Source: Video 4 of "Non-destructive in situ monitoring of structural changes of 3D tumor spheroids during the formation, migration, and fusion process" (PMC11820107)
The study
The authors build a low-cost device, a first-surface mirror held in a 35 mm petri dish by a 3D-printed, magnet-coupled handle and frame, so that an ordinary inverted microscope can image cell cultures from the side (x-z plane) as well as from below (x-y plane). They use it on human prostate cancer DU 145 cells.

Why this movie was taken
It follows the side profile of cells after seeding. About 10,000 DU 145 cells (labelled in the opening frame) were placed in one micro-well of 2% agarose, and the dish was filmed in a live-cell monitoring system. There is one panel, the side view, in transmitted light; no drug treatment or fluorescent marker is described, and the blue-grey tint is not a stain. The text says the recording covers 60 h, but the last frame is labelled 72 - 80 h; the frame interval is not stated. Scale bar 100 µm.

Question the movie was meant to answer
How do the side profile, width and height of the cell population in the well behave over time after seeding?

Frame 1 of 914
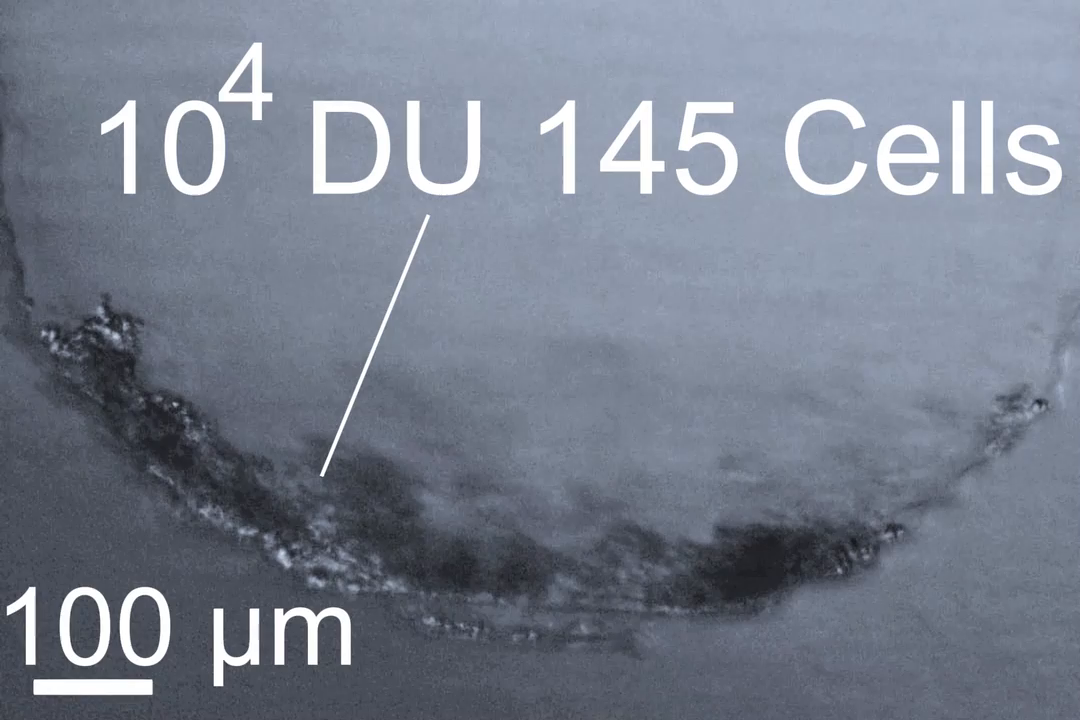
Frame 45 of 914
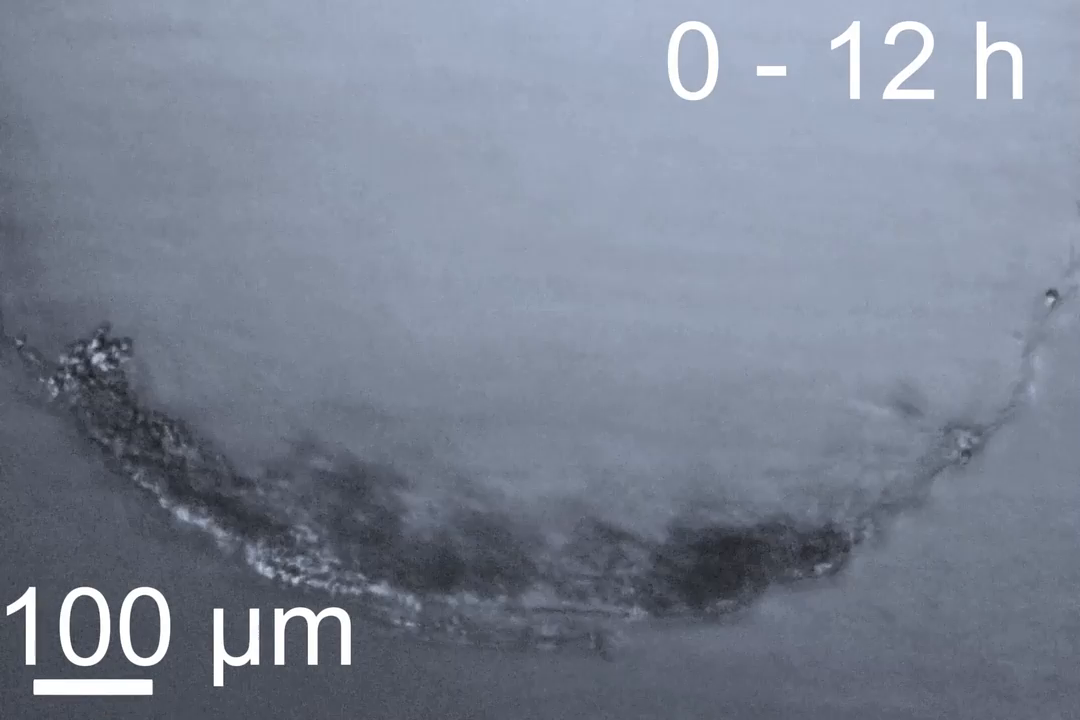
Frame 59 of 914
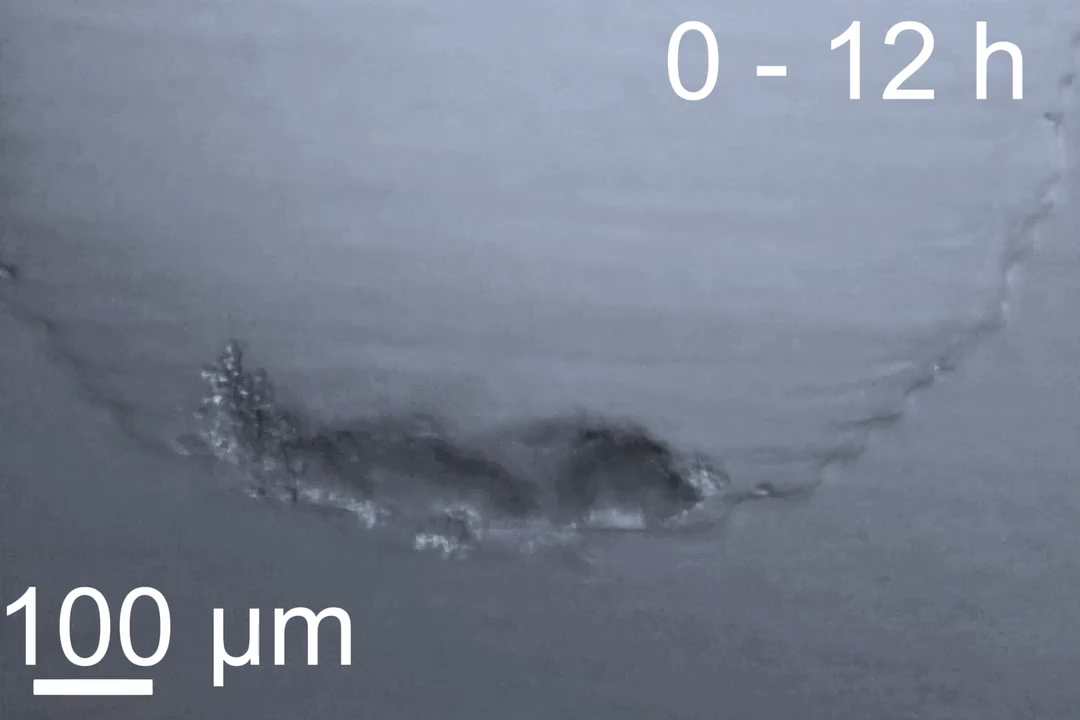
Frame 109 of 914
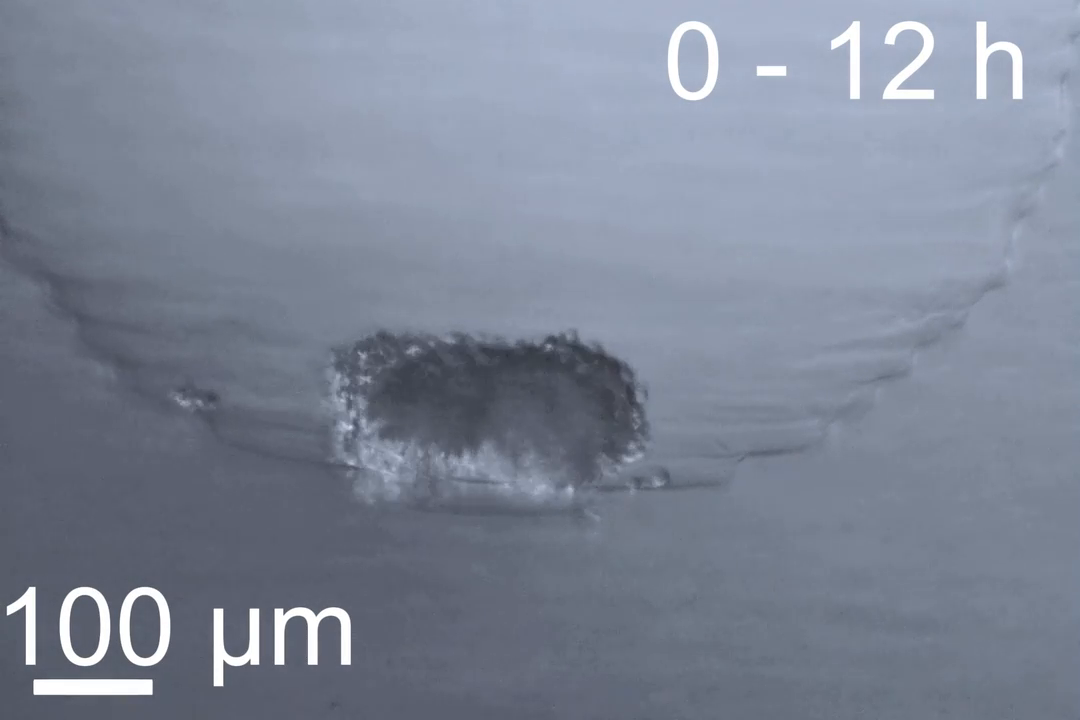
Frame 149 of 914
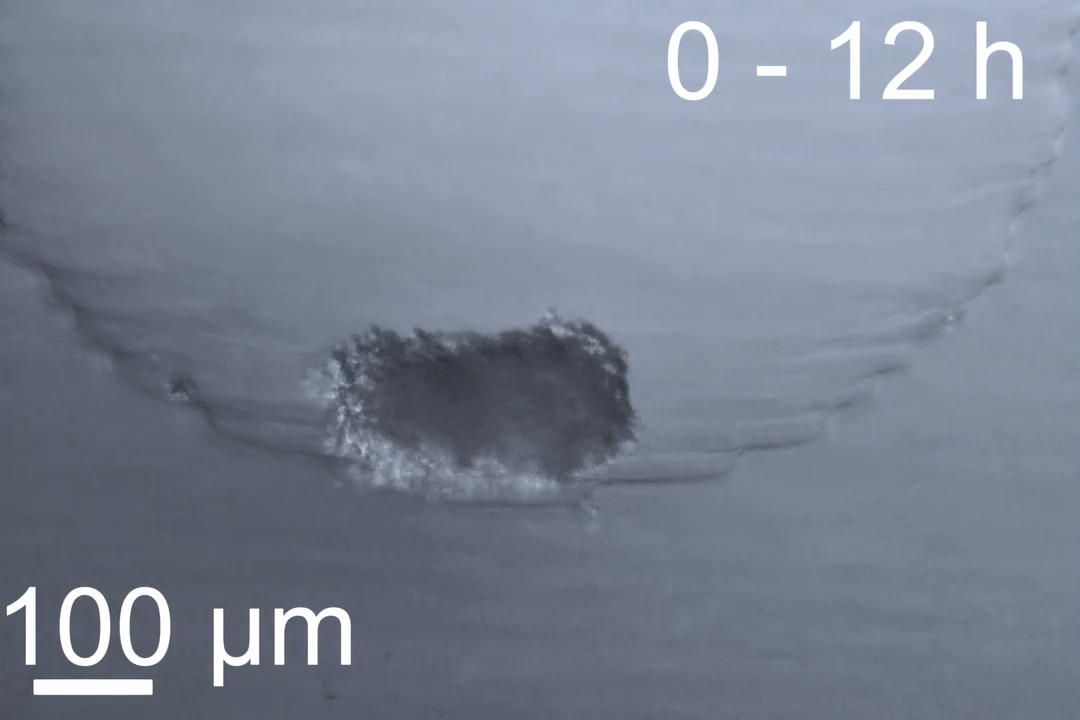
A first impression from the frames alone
The visible aggregate looks too small to hold the cells that were seeded, unless it is very long in depth. Seen: the main mass starts about 700 µm across and mostly 50-100 µm thick; the aggregate ends about 190 by 137 µm. Inference: a round cap of the starting size holds roughly 3x10^7 µm3. That suits 10,000 cells of about 15 µm diameter (an assumed size), which need about 1.8x10^7 µm3. The final outline, taken as round in plan, holds only about 2.6x10^6 µm3, roughly tenfold less than the starting cap. Much of the deficit is already present by about frame 131 (about 265 by 140 µm). Loss of gaps between cells could explain perhaps a twofold change. The rest needs a ridge several hundred µm long in depth, other aggregates out of view, fewer cells in the well than stated, or heavy cell loss. The near-constant side area between frames 59 and 109 fits contraction across the view without matching contraction in depth. The notes treat hidden depth as a caveat but do not do this mass balance.

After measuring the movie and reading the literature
Tumour-cell clump too small for its label
In one film, the final cell clump is too small to hold the labelled 10,000 cells if it is round and the scale bar is right; a wrong cell number or scale, plus an overestimated starting volume, is the likeliest cause, but no view from below exists to prove it and early cell loss is not excluded.

The tests that would settle this cannot be run: this single well has no bottom view, no cell count and no calibration image from its own instrument. The cause is therefore inferred.

Cells dropped into a round-bottomed agarose well settle as a thin layer, gather and round up. In this one film the clump left at the end looks far too small for its label of 10,000 cells. The dimensions hold. By the burned-in bar the final body is 190-203 by 137-149 µm. If round in plan it holds 2.6-3.2 million cubic µm, about 260-320 per labelled cell, against about 1,770 for an assumed 15 µm cell.

The comparison with the start is weaker, because it assumes a filled cap. In sister wells, bottom views at 0 and 3 h show rings that look like a bowl from the side. The same cap arithmetic on the paper's curves gives false losses of 7-fold and 3-fold in the two densities I calculated, although those wells end as compact bodies. The film's early fall is about 6-fold. Whether this well held a ring is not settled: the middle is thinner in frames 1-49 but the profile is one-sided in 53-57.

The mismatch with the label remains. Frame 131 matches the paper's 2,500-cell wells at 20 h, and the end point is about eight times smaller in volume than Figure 3B at 60 h. The paper's own 10,000-cell spheroids range from about 170 to 370 µm across Figures 3, 4, 6 and 7. Well curvature agrees between three of three films (520-656 µm), which argues against a bar error here alone, yet all differ from the stated 1 mm radius. Figure 1 validates lengths on a microscope, not on the live monitor used for this film.

Cell loss is neither shown nor excluded. Attenuation drops from 12.7k to 2.6k over frames 1-57, together with brightness jumps. It is flat from 59 to 131 (4.3k, 4.2k) and reaches 9.4k at the end, while area falls 30% after frame 521. Late compaction fits, but so could some loss. A depth ridge of 610-870 µm would be unlike the compact bottom views in all four densities.

The paper plots the size changes but makes no mass balance. I read this as most likely a problem of projection, label and scale, worth knowing for anyone taking volumes from these side views, and not as evidence of new biology.

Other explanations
Wrong bar in this film as the main cause (about 25%, may overlap with the best explanation). For: a bar near 200 µm would give about 380 x 274 µm, near Fig 3B; stated well radius is 1 mm against 520-595 µm fitted; this film came from a different instrument (MoniCyte), which Fig 1's calibration does not cover. Against: Videos 2 and 3 give 560-656 µm, so 3 of 3 films agree (hand-picked points); starting width of about 840-870 µm (approximate) matches Fig 3B; the bar-free ratio of aggregate width to well curvature is about 0.33 at the end against about 0.6-0.7 in Fig 3 (by eye).

Substantial cell loss or volume loss (about 20% as a main cause). For: attenuation and dark area drop over frames 1-57, and area falls about 30% after 521. Against: the early drop coincides with brightness changes; attenuation is flat 59-131 and rises later; no large shed population seen. Compaction explains the late fall equally well.

Long ridge in depth (about 7%). For: depth is unseen. Against: 610-870 µm beside a 190-270 µm width; the 20 h and later bottom views in Fig 3A and 5A (4 of 4 densities) are compact, elongation at most about 1.3 by eye.

Other aggregates out of view (about 5%). Against: none seen on the visible well bottom; hidden or blurred ones are not excluded.

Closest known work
Nearest: PMC11820107 (source, opened): same cells, method and label, with bottom views in sister wells; ring-to-compact-body change reported. Left over: only the size-against-label discrepancy, a data-quality note rather than biology.
PMC10419262 (opened at passages, figures not seen): related earlier method, DU 145 at 5e3-6e4 cells per well in 2 mm agarose wells, top and side views; no mass balance in the passages read.
PMC10315810 (opened at passages): DU-145 spheroids need about 5 days to become firm; different wells.
PMC6023212 (abstract opening only): automated monitoring of aggregation in microwells.

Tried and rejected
Full-movie segmentation returned no output; repeated on about 80 frames, where frames 1-41 merge text and wall, and 47-55 catch only part of the mass. Dark-only re-measurement is usable only as a rough guide for frames 1-57; from frame 59 it picks up well wall, so its later widths and fifths are discarded. Ring test in this well: inconclusive. Grain size as ruler: set by image resolution (5.7-8.5 px in nearly all crops); the smaller µm values in Video 4 (about 5-7 against 7-16 in Videos 2 and 5) lean towards a wrong bar but are not trusted. Well curvature as an absolute ruler: fails, since nominal 1 mm differs from the fit in 3 of 3 films. An earlier statement of mine that attenuation stays flat through the early collapse was too wide and is withdrawn; it holds only for frames 59-131.

